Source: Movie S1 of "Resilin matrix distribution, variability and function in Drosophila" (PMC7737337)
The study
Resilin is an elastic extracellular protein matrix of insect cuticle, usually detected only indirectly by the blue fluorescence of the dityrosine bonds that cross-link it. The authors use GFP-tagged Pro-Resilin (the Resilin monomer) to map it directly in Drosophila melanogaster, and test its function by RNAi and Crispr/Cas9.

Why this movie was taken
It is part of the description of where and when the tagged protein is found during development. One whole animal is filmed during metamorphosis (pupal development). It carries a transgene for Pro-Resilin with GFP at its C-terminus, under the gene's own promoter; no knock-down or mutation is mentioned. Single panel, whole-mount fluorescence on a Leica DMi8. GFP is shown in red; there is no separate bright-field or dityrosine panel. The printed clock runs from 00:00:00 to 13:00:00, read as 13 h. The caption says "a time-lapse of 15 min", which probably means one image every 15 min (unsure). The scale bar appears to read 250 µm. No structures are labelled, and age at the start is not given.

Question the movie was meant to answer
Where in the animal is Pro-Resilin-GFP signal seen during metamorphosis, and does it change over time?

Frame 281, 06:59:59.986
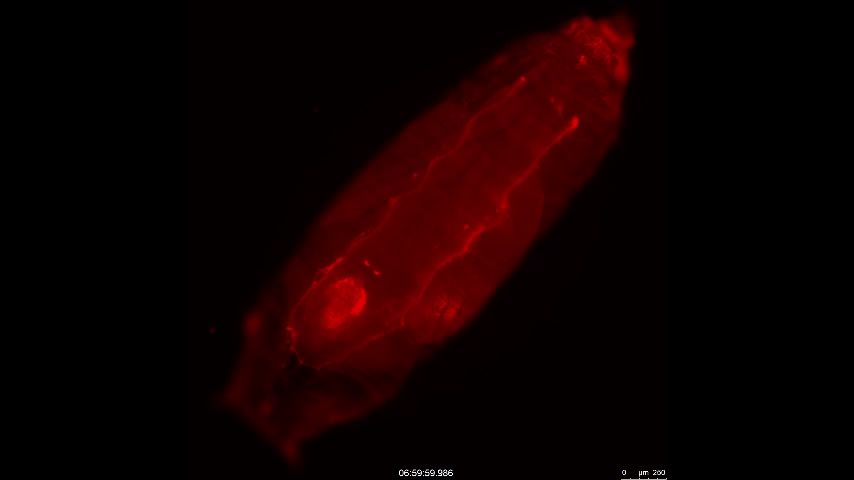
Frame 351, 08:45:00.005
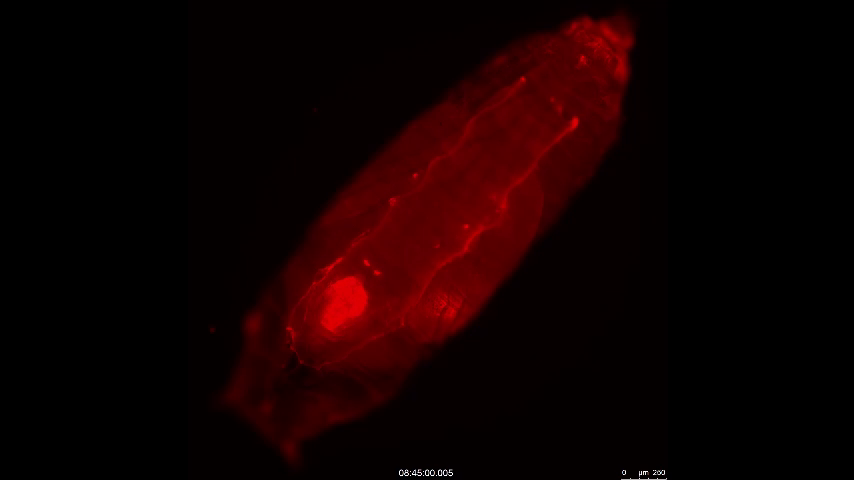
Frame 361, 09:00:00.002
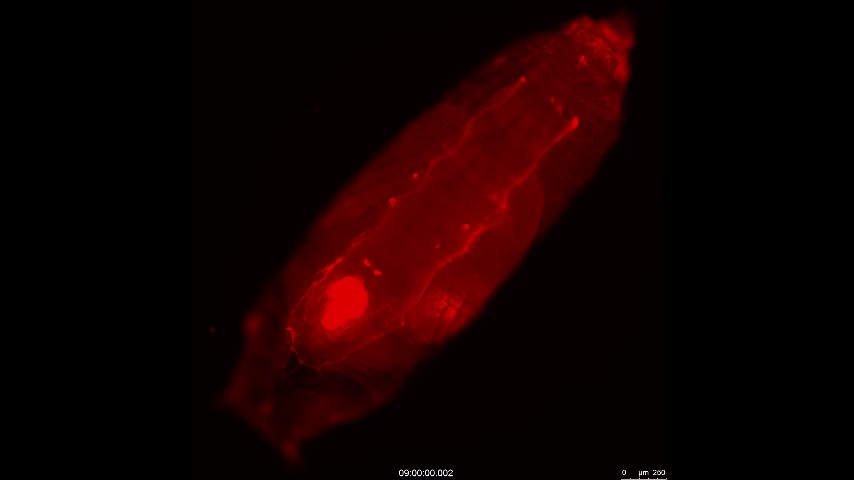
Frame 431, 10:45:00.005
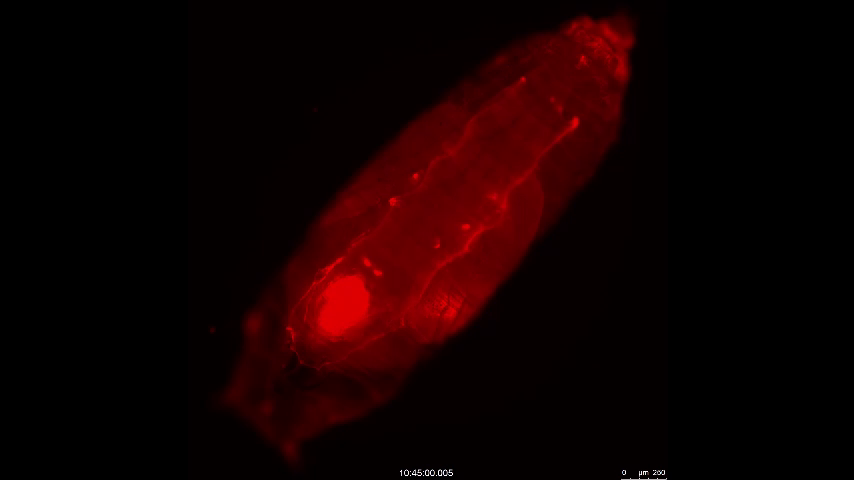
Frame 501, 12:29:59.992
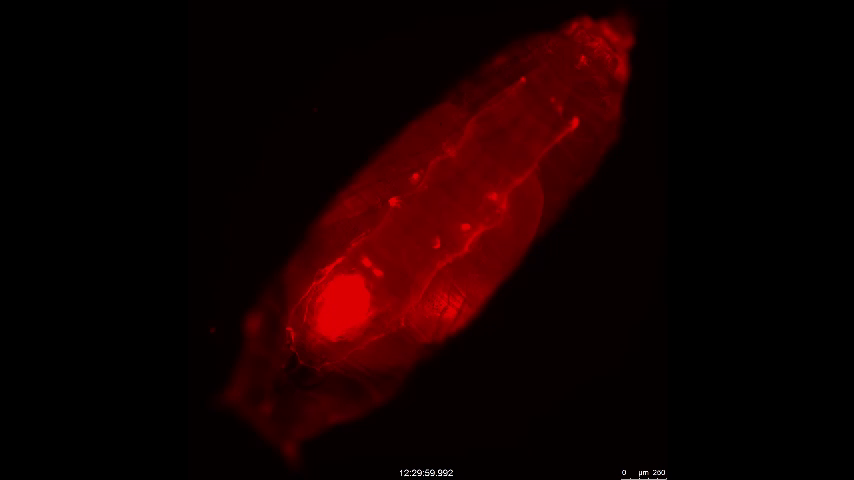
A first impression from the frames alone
Three spot pairs form a regular ladder with similar spacing and similar distance from the midline, as expected of a serially repeated structure. Seen: besides the close pair just behind the frontal domain, three pairs lie at similar lateral distances, with roughly even axial intervals (about 0.2 mm by my estimate from the scale bar, whose reading is uncertain). The pairs become clear at different times, the rearmost last. Established: Pro-Resilin-GFP is reported near leg joints, and flies have three thoracic leg pairs. Inference: the ladder may be the same joint or cuticle attachment on the three leg pairs, or successive joints of one leg pair. The two readings predict different developmental timing. The notes suggest legs but do not use the spacing.

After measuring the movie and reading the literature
Six leg-joint resilin spots, already labelled by authors
Three left-right pairs of glowing spots that appear in one developing fly pupa are real, and the authors' own Figure 1A already labels the same pattern as one joint, the trochanter, on each of the three pairs of legs.

What decides identity, a leg outline or a joint marker beside each spot, is absent from this movie and cannot be run here. The assignment below is by position.

An adult fly's legs form folded inside the pupa. Each has a trochanter, a short segment between hip and thigh, where rubber-like Resilin is later abundant. The first reader saw three left-right pairs of spots in a ladder and asked whether they are one joint on three legs, or three joints of one leg pair.

All six spots are there in the one animal filmed. A blind search for brightening spots put five of them, with the close head pair, as its seven strongest hits. The sixth, rear right, ranked only 19th and rests on symmetry with its partner. The spots stay within about one pixel late in the movie, control tissue is flat and the neighbouring tracts barely change.

The ladder is matched left to right but not regular: 32-33 pixels from front to middle pair, 41.5 from middle to rear. The middle pair appears before the front pair on both sides at all 18 detection settings. The rear pair is clearly last on the right. On the left it is last at 14 of 18 settings, with three ties and one reversal. Brightness ends near the display ceiling, so final amounts cannot be compared.

The identity is already in print. Figure 1A labels this very pattern cibarium, labellum (the close pair), and trochanter 1, 2 and 3. Relative spacings read by eye agree, and shared asymmetries suggest the same animal, although the scale bars disagree by about a quarter. This is the authors' reading, not an independent repeat. Their text says near leg joints, probably tendon bases. The trochanter patch is large and bright in adult legs, and later work finds a strong band there too.

I therefore favour one repeated structure on three leg pairs, most likely the trochanter. Against it, the knee and an unassigned thoracic patch are also bright in adults, so another repeated site is the best rival, and it is unexplained why each presumed leg shows only one spot. Spiracles or tract beads fit poorly, since left front and left middle spots lie off the tract.

What I did not find in print is the middle pair's lead. It is one animal, one view and one focal plane, and its cause is untested. Depth, overlap or patch size may explain it. The other movies show adults without fluorescence (captions). Several pupae imaged in focus stacks would settle it. The finding is ordinary and already labelled, hence the low score.

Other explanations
1. Successive joints of one leg pair (about 5%). For: knee and tibia-tarsus also carry patches in adult legs. Against: it leaves two leg pairs dark; the order 2,1,3 is not simply proximal to distal; the authors label three legs. No direct test, as no legs are visible.

2. Another repeated leg or thoracic site: coxal articulation, knee, or the unassigned thoracic 'txs' patch (about 17% in all, part of which is still one structure on three legs). For: all carry Pro-Resilin-GFP in adults, and 'txs' and the knee are bright in Fig. 3. Against: only the authors' choice and the large size of the trochanter patch.

3. Spiracles, or beads on the tract-like lines (about 2%). For: adult spiracles carry strong GFP (Fig. 1F), and right pair 1 and pair 3 lie on or near the tracts. Against: left pair 1 and left pair 2 lie off the tract. Tract contrast away from the spots changed by only -4.8 to +4.0 in ten stretches, against rises of 69-86 for five spots and 24 for right pair 3.

4. Focus or display artefact creating the spots (about 1%). Against: flat control region, fixed positions, stable tracts. Focus and depth could still change the apparent order.

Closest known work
PMC7737337 (source, passages opened): nearest. Same structures, labelled trochanter 1-3 in Fig. 1A. Left over: spacing values and onset order in one animal.

PMC13310938 (passages opened): Pro-Resilin at trochanter, tibio-tarsal joint and tarsus; band at the femoro-trochanteral joint of adult D. melanogaster. Same site; no pupal timing in the passages read.

PMC9539844 (passages opened): adult trochanter dityrosine in D. melanogaster, D. suzukii and D. hydei. Same site; adults, no pupal order in the passages read.

PMC10532044 (not opened, abstract): resilin expression high in honey bee worker pupae; different species, no leg-by-leg order in the abstract.

PMC6451353 (not opened, abstract): leg tendon precursors arise among intersegmental joint cells; background, not resilin.

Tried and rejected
- A strictly regular ladder: rejected; intervals differ by 27%.
- Front-to-back activation: not seen; pair 2 leads pair 1 at 18/18 settings on both sides.
- A firm 2-1-3 order on both sides: weakened; on the left, pair 1 precedes pair 3 at only 14/18 settings, with a tie at 25% rise.
- Blind detection of all six spots: failed for right pair 3, ranked 19th.
- Fig. 1A as an independent animal: not accepted, too similar in asymmetry.
- Other movies as controls: S7 has no fluorescence.
- Searches for an order of resilin or cuticle deposition across legs: nothing matching in returned titles and openings.

